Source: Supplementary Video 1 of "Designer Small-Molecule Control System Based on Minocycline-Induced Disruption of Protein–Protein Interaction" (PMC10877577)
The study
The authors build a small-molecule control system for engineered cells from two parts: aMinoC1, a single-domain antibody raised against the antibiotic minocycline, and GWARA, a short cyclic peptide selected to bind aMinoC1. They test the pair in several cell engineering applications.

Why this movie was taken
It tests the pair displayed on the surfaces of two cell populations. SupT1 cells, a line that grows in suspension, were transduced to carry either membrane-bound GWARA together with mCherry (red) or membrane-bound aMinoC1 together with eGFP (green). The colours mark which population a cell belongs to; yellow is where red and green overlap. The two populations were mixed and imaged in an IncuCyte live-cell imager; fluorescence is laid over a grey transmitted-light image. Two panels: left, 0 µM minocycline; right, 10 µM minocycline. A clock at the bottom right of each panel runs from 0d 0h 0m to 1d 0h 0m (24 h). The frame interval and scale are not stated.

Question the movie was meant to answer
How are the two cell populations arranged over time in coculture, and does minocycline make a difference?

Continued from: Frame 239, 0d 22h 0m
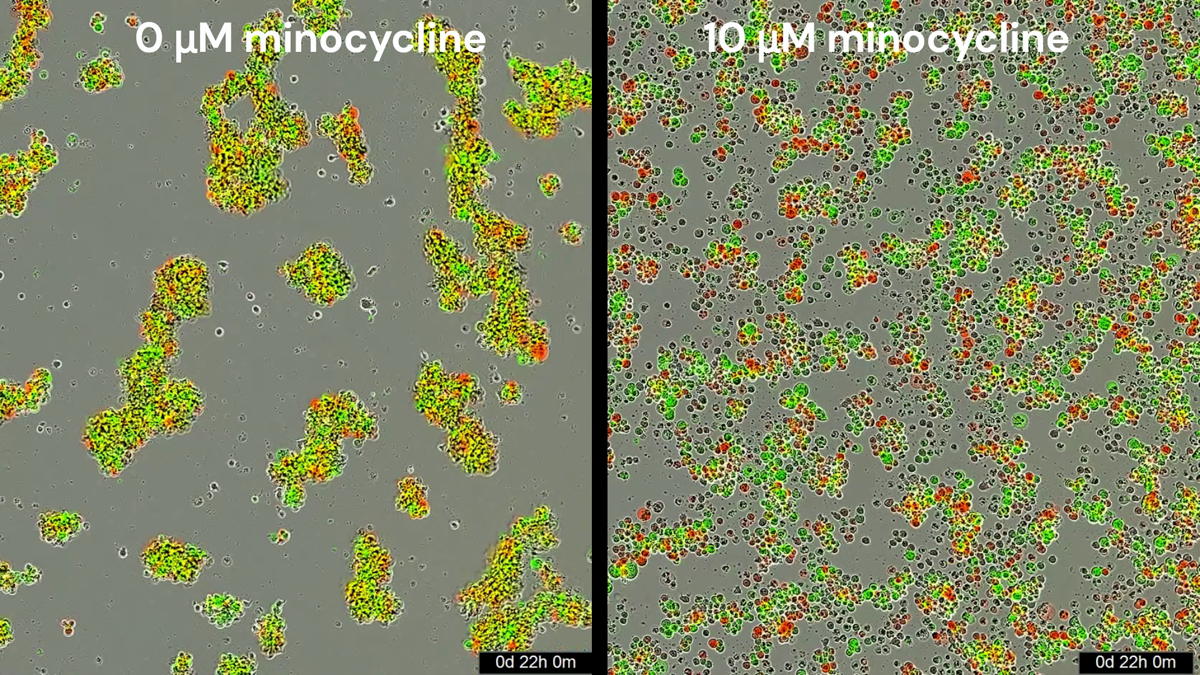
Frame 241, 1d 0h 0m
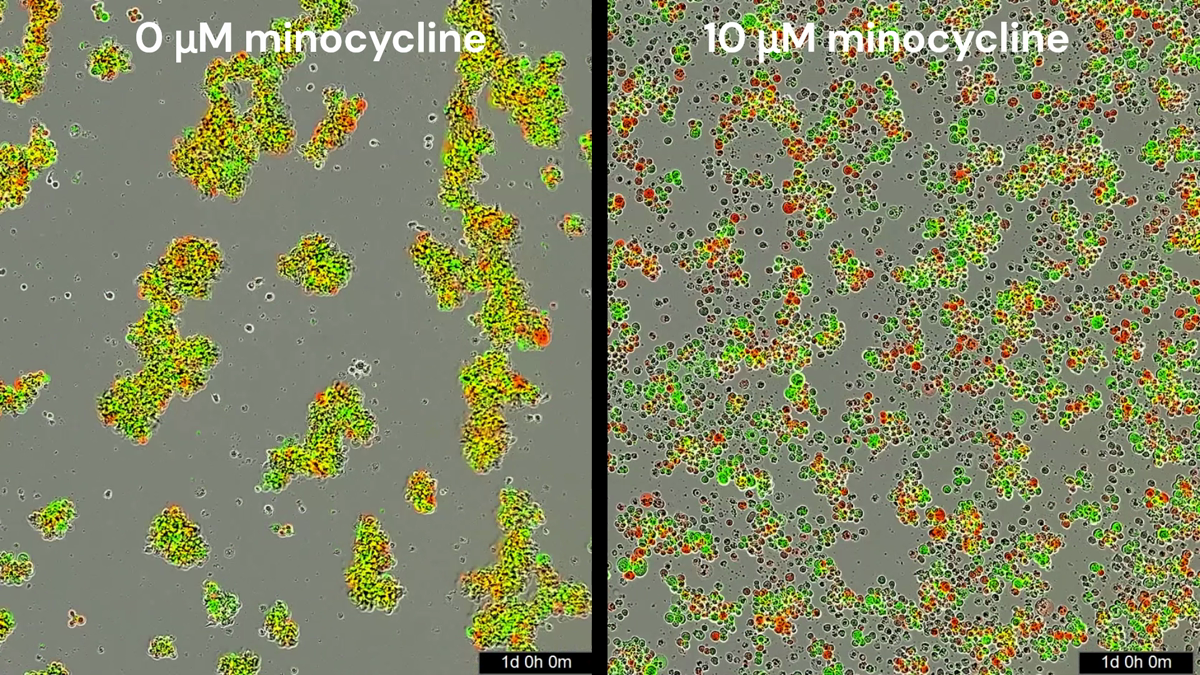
Without minocycline, whole aggregates are still bonding at 24 h, so outer cells probably still display usable GWARA and aMinoC1. The upright pair has left the S-shaped mass and lined up beneath the long right-hand column, now nearly or actually touching it. On the way it probably picked up the small group that had lain alone in its path. Higher up, the upper-right clump has swung upright and met the column's upper part, making one long chain. The ring's opening has narrowed but not closed as its lower lobe swung outward, and the long clump's neck still holds while the upper lobe tilts, so old junctions continue to act as hinges.

With 10 µM minocycline, gaps and loose patches are slightly clearer, yet no comparable dense masses form. Many cells remain single, most of them dim and often mottled, while brighter cells mostly sit in the patches. The drug therefore prevents most large-scale aggregation for the full day. Competition for the antibody pocket remains the likeliest reason, though the movie includes no drug washout to test reversal and no receptor-free cells to measure ordinary SupT1 clumping.

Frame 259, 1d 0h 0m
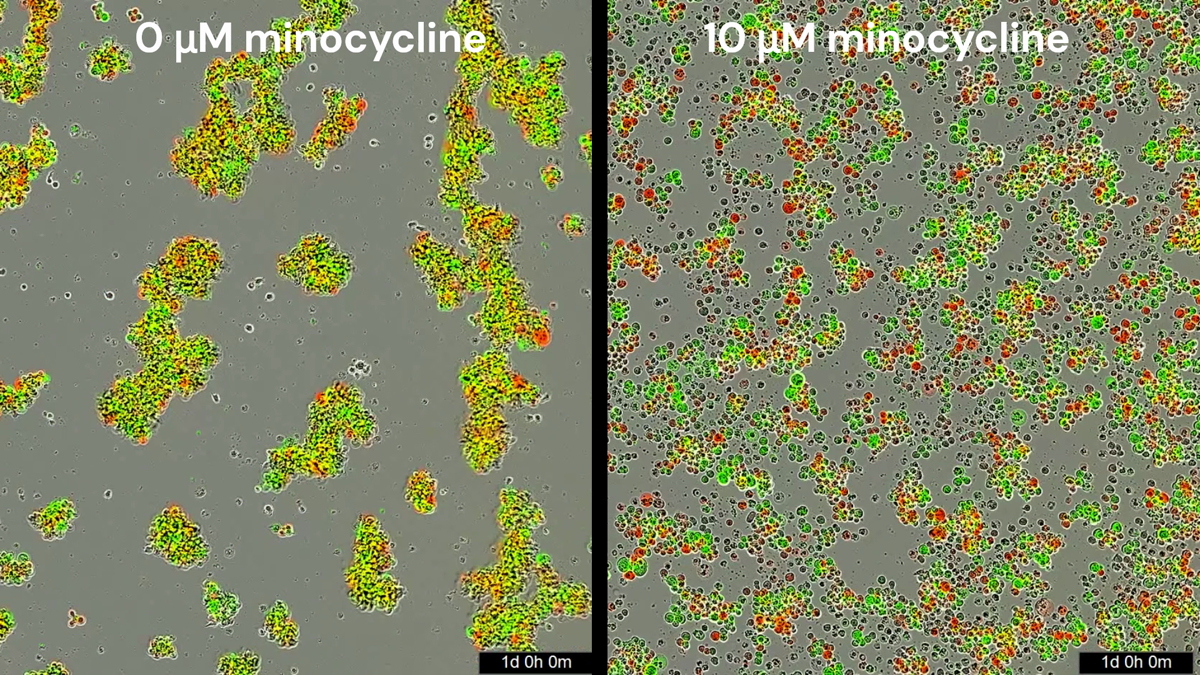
Neither culture has moved on: the clock still reads 24 h and every cell and clump holds its place, so this is the same final time point and adds nothing about how long the bonds or the block last.

The held view does bear on drug toxicity, another possible reason for the failure to aggregate. Under 10 µM minocycline, many brighter cells still look round and keep their reporter, and the eGFP clover shows that some cells divided in the drug. But pale, mottled cells with dark internal bodies are now common, especially among the dim singles, and a swollen eGFP cell right of centre looks damaged. Some of these cells are probably dying; shrunken and broken cells also collected without the drug, so the drug need not be the cause. In HL-60 leukaemia cells, 24 h in minocycline halved viability at 9.9 µg/ml, about twice the dose used here [PMC4266609], so mild toxicity is possible. It cannot easily explain the result, because the cultures already differed sharply at 2 h. Blocked GWARA-aMinoC1 binding remains the simpler explanation, though no viability dye or drug-treated, receptor-free control is shown.

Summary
SupT1 cells grow in suspension and normally hold one another only weakly. Here, GWARA on the mCherry cells and aMinoC1 on the eGFP cells form an artificial adhesion pair, so many weak bonds across a contact can hold unlike neighbours together. Minocycline, the antigen of aMinoC1, probably competes for the same pocket.

Without drug, cells in short chains and small groups at 0 h had gathered into mixed clumps by 2 h, too fast for division to explain. With few singles left, growth continued mainly by clumps docking and fusing, from roughly 80 clumps and groups in view at 2 h to about 20 at 24 h. Between 6 and 14 h, many clumps tightened and some arms folded in, though others stretched, split or came away and rejoined. From 16 to 24 h, joined clumps swung and travelled as units, forming a long chain and a ring by 24 h.

With 10 µM minocycline, cells kept exchanging neighbours but built no comparable masses. Small mixed clusters appeared within 2 h, and loose patches then coarsened slowly. At least one eGFP pair became four cells between 8 and 12 h, so some cells divided in the drug. Many dim cells, often mottled, were still single at 24 h.

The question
Without minocycline, the two populations gather within 2 h into mixed aggregates, which merge into fewer, larger masses over 24 h. With 10 µM they remain a loose layer of singles, strings and patches. The movie answers both parts clearly for these two wells: the cultures look broadly alike at 0 h, apart from small groups already present without drug, and differ strikingly at 2, 8, 14 and 24 h. The treated culture starts about a quarter more crowded, so scarce contacts cannot explain its dispersal. Later damage to cells cannot easily explain it either, because the difference is already clear at 2 h. Mechanism is answered only partly: competition at aMinoC1 is likely, but no receptor-free controls, dose series, washout or replicate wells are shown.

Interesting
1. Clumps fuse but round slowly: the long clump keeps a neck from 8 to 24 h, and a ring persists. Bonds may let cells change partners only slowly, or the receptors may grip the cytoskeleton poorly: in L929 cells, nanobody-GFP tethers lacking an adhesion molecule's intracellular tail made only small contacts [PMC9892004]. The shapes are clear; the cause is a guess, and the receptors' tails are not described here. Weaker-binding GWARA variants, drug added after clumping, or receptors with an adhesion tail would separate these.

2. The populations stay finely mixed inside clumps, yet mCherry-rich patches sit on some rims (14 and 24 h). Unlike-cell adhesion could mix interiors and leave partner-poor cells outside. I am moderately sure of the pattern, since stacking blurs it. Confocal imaging across different mixing ratios, with surface receptor staining, would test this.

3. The block is incomplete at small scale. Under drug, the share of reporter-bright area where both reporters overlap rose from about 6% to 20% within 2 h, then slowly to about half by 24 h; brighter reporters and chance stacking add to this. Without drug it went from about 19% to 60% and then 90%. Residual binding, ordinary SupT1 clumping or division could each contribute. Higher doses, receptor-free cells and division tracking would separate these.

